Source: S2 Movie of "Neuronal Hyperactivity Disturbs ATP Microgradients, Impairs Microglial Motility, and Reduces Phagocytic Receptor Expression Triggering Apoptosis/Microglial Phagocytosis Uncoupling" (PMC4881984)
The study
The authors examine how microglia, the brain's resident phagocytes, engulf apoptotic cells in the mouse and human hippocampus under several challenges, including a mouse model of mesial temporal lobe epilepsy made by injecting kainic acid (KA) into the hippocampus.

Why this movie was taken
To look at the basal movement of microglial processes in the living brain. A 2-month-old CX3CR1-GFP/+ mouse, in which all microglia express GFP (white here), received KA in the hippocampus one day earlier. Under isoflurane, the cortex overlying the hippocampus was imaged by two-photon microscopy through thinned skull (the methods say motor cortex). Single panel; no lesion is made during imaging. Z-stacks with 1 µm steps were taken every 1.5 min for 13.5 min (10 frames); the frames are probably projections. The printed clock is min:s by the methods, though the caption says hr:min. Scale bar 20 µm. A companion movie presumably shows a saline-injected control.

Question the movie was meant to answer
How do microglial processes in the living cortex behave over several minutes, one day after KA injection, and how does this compare with saline-injected mice?

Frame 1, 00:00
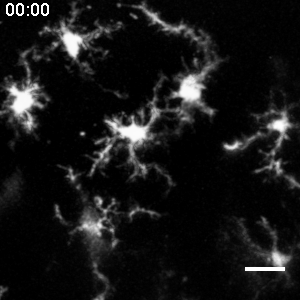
Microglia, the brain's resident phagocytes, tile this cortex, each holding its own territory around a largely stationary soma. In healthy cortex, actin-driven extension and retraction of their processes samples the surrounding neurons, synapses and vessels within minutes to hours, and purines such as ATP released from injured cells draw the tips in through P2Y12. One day after KA, seizure activity and dying hippocampal cells could disturb those cues, even in cortex away from the injected site. With no lesion made here, the movie tests basal motility, which underlies a microglial cell's chance of meeting a dying cell; isoflurane may itself dampen it.

GFP fills the cytoplasm, so it reports shape, not activation. About seven cells are visible, and all keep branched arbors, none being amoeboid. Several have stout somata roughly 10 µm across (saturation exaggerates this) with short, bushy processes, which may reflect mild reactivity, while others send out long branches; the cell at the right ends one in a thick, hooked tip. A small ring-like ending on the lower-left cell could be a phagocytic cup or simply a curled process, since no apoptotic marker is present. Isolated spots are probably process segments or fragments of unclear origin. Motility cannot be judged from one time point.

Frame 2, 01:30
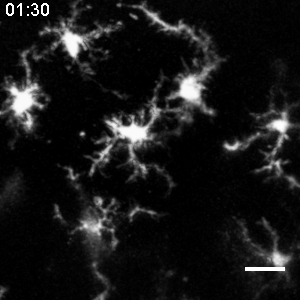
The microglia keep their main branches in place while their finest endings shift slightly, the pattern expected of basal surveillance. Somata and thick processes, probably stiffened by microtubules, hold position, whereas actin-rich tips can grow and shrink within a minute or so. The clearest gain is in the upper-right cell, whose process toward the central cell reaches about 2 µm farther and now ends at a thin bridge beside the central cell's side branch; overlap in depth could mimic that contact. On the right cell's lower branch one side twig lengthens by 1–1.5 µm. Its hooked ending stays thick but bends into a slightly deeper U. The outermost stretch of the lower-left cell's upward process fades without clearly shortening, and the detached-looking branch below the central cell is unchanged. These shifts are small and a focal change could add to them, so one interval gives neither a speed nor proof of impaired motility.

No tips converge on a common target, so there is no sign of a local injury signal. The ring-like ending persists, which fits either a cup or a stable curl.

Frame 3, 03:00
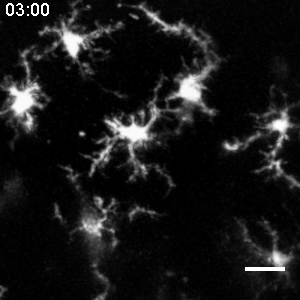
The microglia are remodelling fine endings on a fixed scaffold: across 3 min no soma has moved and no primary branch has been lost. The clearest change is in the right cell, whose hooked ending keeps its place while a fine twig rises from the arm nearer its stalk, making the curl more cup-like. Local actin assembly and membrane flow could do this without lengthening the process. It may be wrapping something unlabelled or simply curling, and nothing shows a target being enclosed.

The central cell's lower-left side twig reaches about 1–1.5 µm farther out, plausibly a small exploratory extension, while the right cell's lower branch takes back about 1 µm of the side twig it had just extended. A thin upward branch of the right cell is now distinct where there was only haze, but a slight focal shift could reveal it, so it is not clearly new growth. The tips still change independently, with no shared direction. Some motility therefore persists one day after KA.

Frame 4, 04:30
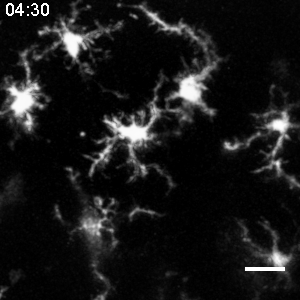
The microglia are now withdrawing some fine endings while others hold. The clearest change is in the process reaching up from the lower-left cell toward the central one: its thin tip has shortened by about 2–2.5 µm and now ends in a blunt, brighter knob. Local actin disassembly or contraction could pull cytoplasm back into such a knob. That is roughly 1.5 µm/min, somewhat below the mean tip speed of about 2.4 µm/min reported in hippocampal slices from both control and kainate-treated mice (PMC4634193), though some of the loss could be a focal shift, since this cell's soma dims by about a tenth.

Meanwhile, a fine twig below the right cell's lower branch fades out, and a longer neighbouring twig gains less than 1 µm. The far end of its cup-like ending begins to turn inward, while the inner twig that appeared last time is still there; the curl is tightening, with no target seen inside it. The lower-left cell's ring persists, and a neighbouring ending now curls into an open loop, perhaps another exploratory shape. Somata and main branches stay fixed, and changes share no direction, so this still looks like surveillance.

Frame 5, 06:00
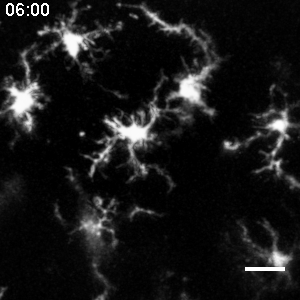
The microglia are still swapping fine twigs while holding their arbors. The central cell extends a thin, arching twig above its soma by about 1–2 µm, and its lower-left side twig gains a little, under 1 µm. Actin polymerisation at the tips probably drives both. On the right cell's lower branch a small side twig fades while the longest one keeps its reach, and the upper-left cell's twigs bend into a loop.

The lower-left cell's upward process has stopped shortening and its knob has thinned, consistent with a pause in withdrawal or with focus. The right cell's curl goes on tightening: its far end folds inward and thickens while the stalk behind it begins to dim, as if cytoplasm were collecting at the tip. The upper-left cell's leftward branch is also filling at its end, and the right cell's upward twig gains a brighter tip. Swollen endings can come from cytoplasm flow or from a tip pausing on something unlabelled, and no target is visible. The swellings lie in different places, so local cues probably govern each tip independently.

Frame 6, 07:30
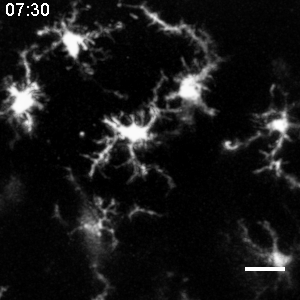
The microglia are now taking back some of the twigs they had just sent out, which makes the extension look exploratory rather than a step toward lasting growth. The central cell's arching twig above its soma, which lengthened in the last interval, loses its faint outer arch and ends up to 1.5 µm shorter, with a brighter stump, probably as its tip actin disassembles and cytoplasm returns. On the same cell's downward process, a leftward side twig sends a faint tip about 1 µm farther, so gain and loss remain mixed within one arbor.

The lower-left cell's ring-like ending has lost its clean outline and become irregular. With no target seen enclosed, that favours a transient curl over a phagocytic cup, although this cell's blur makes a focal shift possible. The right cell's ending has tightened further into a hook, and its stalk dims again. The upper-left cell's leftward ending swells into a clear small bulb, and the upper-right cell's process toward the central cell also thickens near its end, while the thin bridge beyond it stays about as bright. Somata and main branches stay put, and no tips converge.

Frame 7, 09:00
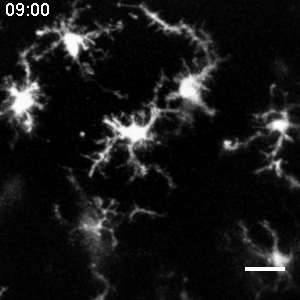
The microglia go on sampling, with small gains and losses side by side in the central cell. The leftward twig on its downward process, which had just advanced, becomes thin and faint and loses up to 1 µm, and the fork below it loses definition. Cytoplasm may be draining out before retraction, though a small focal shift could dim these twigs together. Beside the upper-right neighbour, the same cell now shows a clearer, hooked side twig, extended by about 1 µm.

The lower-left cell's upward process seems to send a faint filament about 1 µm past its former tip. If real, it is regrowing along a path it abandoned earlier, which fits repeated exploration, with tip actin probably reassembling. The right cell's hooked ending continues the same steady change: its inward-turned tip thickens into a knob, while a dark gap remains between the knob and the arm nearer the stalk. The upper-left cell's bulb also grows and edges outward. These swellings build over minutes, unlike the flickering fine twigs, but neither shows an enclosed target. Somata and main branches hold, and nothing converges.

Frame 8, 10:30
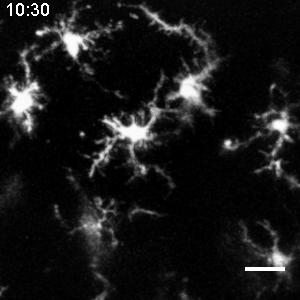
The microglia are withdrawing or thinning some recently extended twigs while keeping their main arbors, so many of these probes last only minutes. The central cell's lower-left side twig, which had advanced earlier, now looks broken near its base although its outer piece stays bright, probably because its neck is narrowing, though a slight focal shift could also break it up. The same cell's hooked twig beside the upper-right neighbour keeps its reach, and a small loop is clearer at that branch's base.

The right cell's inward-turned tip has condensed into a bright, rounded knob roughly 3–4 µm across. A dark gap still separates it from the arm nearer the stalk, so the tip itself has swollen and the curl has not filled in. The knob contains GFP, whereas a freshly engulfed, unlabelled cell should leave a dark core, so this favours a coiled, swollen ending, although a small or digested target cannot be excluded. The stalk keeps dimming. The faint filament beyond the lower-left cell's upward process is no longer distinct, so that regrowth was brief or only a focal effect. Tips still do not converge.

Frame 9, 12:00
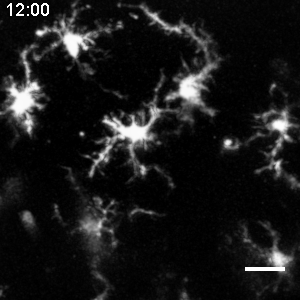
The microglia keep sampling from fixed arbors, but a new GFP-positive body, smooth, oval and roughly 7 by 12 µm, has appeared left of the lower-left cell. Circulating monocytes also express CX3CR1-GFP, so it is probably one passing through or pausing in a vessel; its abrupt arrival and lack of branches fit that better than a microglial soma migrating. Vessels are unlabelled, so this is a guess, and one frame cannot show whether it has left the blood.

The central cell's lower-left side twig is continuous again, so the retraction suggested last time was probably a temporary thinning or focal effect, and the arching twig above its soma sends out a short faint tip again. The lower-left cell's upward process again ends in a bent filament about 2 µm beyond its last tip, which supports repeated probing there.

The right cell's terminal knob grows brighter inside a dimmer partial rim, the coiled arm that leads to it, while the stalk thins further. The knob contains GFP, so it does not show an engulfed unlabelled cell. The upper-left cell's bulb also keeps growing. No neighbouring tips turn toward the new body.

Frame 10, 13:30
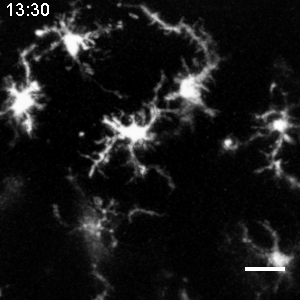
The GFP-positive oval body beside the lower-left cell has gone within 90 s, leaving no trail or branches. A microglial soma would not move that fast. Patrolling monocytes crawl at about 9–19 µm/min in venules of other organs (PMC5742122), enough to leave this edge of the field, so a circulating monocyte remains the best guess, although a move out of the imaged depth is possible.

The microglia themselves keep probing. The lower-left cell's upward process has lost its bent filament, about 2 µm, and ends bluntly again. The central cell's lower-left side twig reaches about 1 µm farther. The lower-left cell's ring-like ending is clear again around a faint GFP-positive centre, so its earlier loss of outline was not lasting.

Over 13.5 min, somata and main branches held, fine tips came and went, and swollen endings built steadily on the upper-left and right cells without a visible engulfment. Surveillance therefore persists one day after KA. In the companion saline movie process edges shift about twice as far per interval (roughly 0.55 against 0.27 µm), which fits slower motility after KA, but one field per condition cannot settle it.

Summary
Microglia hold fixed somata and main branches while remodelling fine endings, probably through actin assembly and disassembly, and so sample nearby tissue. Over 13.5 min seven branched cells kept their positions, and none became amoeboid. Twigs lengthened or shortened by up to about 2.5 µm per 1.5 min interval, often under 1 µm and some of it within focal error. The lower-left cell withdrew its upward tip by 04:30, then probed there intermittently. The central cell extended an arching twig by 06:00, lost it by 07:30 and partly regrew it by 12:00.

Slower, one-way changes ran alongside. The right cell's hooked ending folded its far end inward from about 04:30 and rounded it into a bright knob by 10:30 while its stalk dimmed by about 40%. The upper-left cell's leftward branch gradually gained a bulb. A GFP-positive oval body, possibly a monocyte, appeared only at 12:00. Tips never converged, which argues against a strong local injury signal, and no engulfment was demonstrated.

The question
One day after KA, cortical microglia still extend and retract fine processes from stable arbors, without shared direction. The 03:00–04:30 withdrawal and the 06:00–07:30 reversal show this best. Against the saline companion movie they look slower: process edges shift about 0.27 µm per interval after KA and 0.55 µm after saline, and about 72% of the combined GFP area is shared between first and last frames against 53%. This holds throughout the field. It is still one field per condition, and the saline cells are thicker, less branched and partly retracting, so they may be a reactive baseline or lie at another depth. Kainate slices at 48 h showed unchanged tip speed (PMC4634193). A decision needs three-dimensional tip tracking at matched depth in several mice, and cortex may not represent the injected hippocampus.

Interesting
1. Several endings swell steadily: the upper-left bulb brightens and reaches about 2.5 µm farther out, the right cell's hook and upward twig gain bright tips, and the upper-right cell's process toward the central cell thickens. Total GFP in the hook hardly changes, so its cytoplasm is probably redistributing toward the tip. Saline cells also carry bulbs and cups, so these are not specific to KA. Label apoptotic cells, synapses and lysosomes.

2. The lower-left cell's upward process and the nearby detached-looking branch lose fine ends. This cell dims by about a fifth while the others do not, so a local focal shift may explain much of it. Deeper, drift-corrected stacks with a structural reference would tell.

3. The oval body could be a monocyte in a vessel. A row of rounded GFP-positive bodies also appears briefly in the saline movie, so KA need not be the cause. Process convergence rises after kainate seizures (PMC5237828) but is not seen here. Dye-filled vessels and CCR2-RFP would identify such bodies.

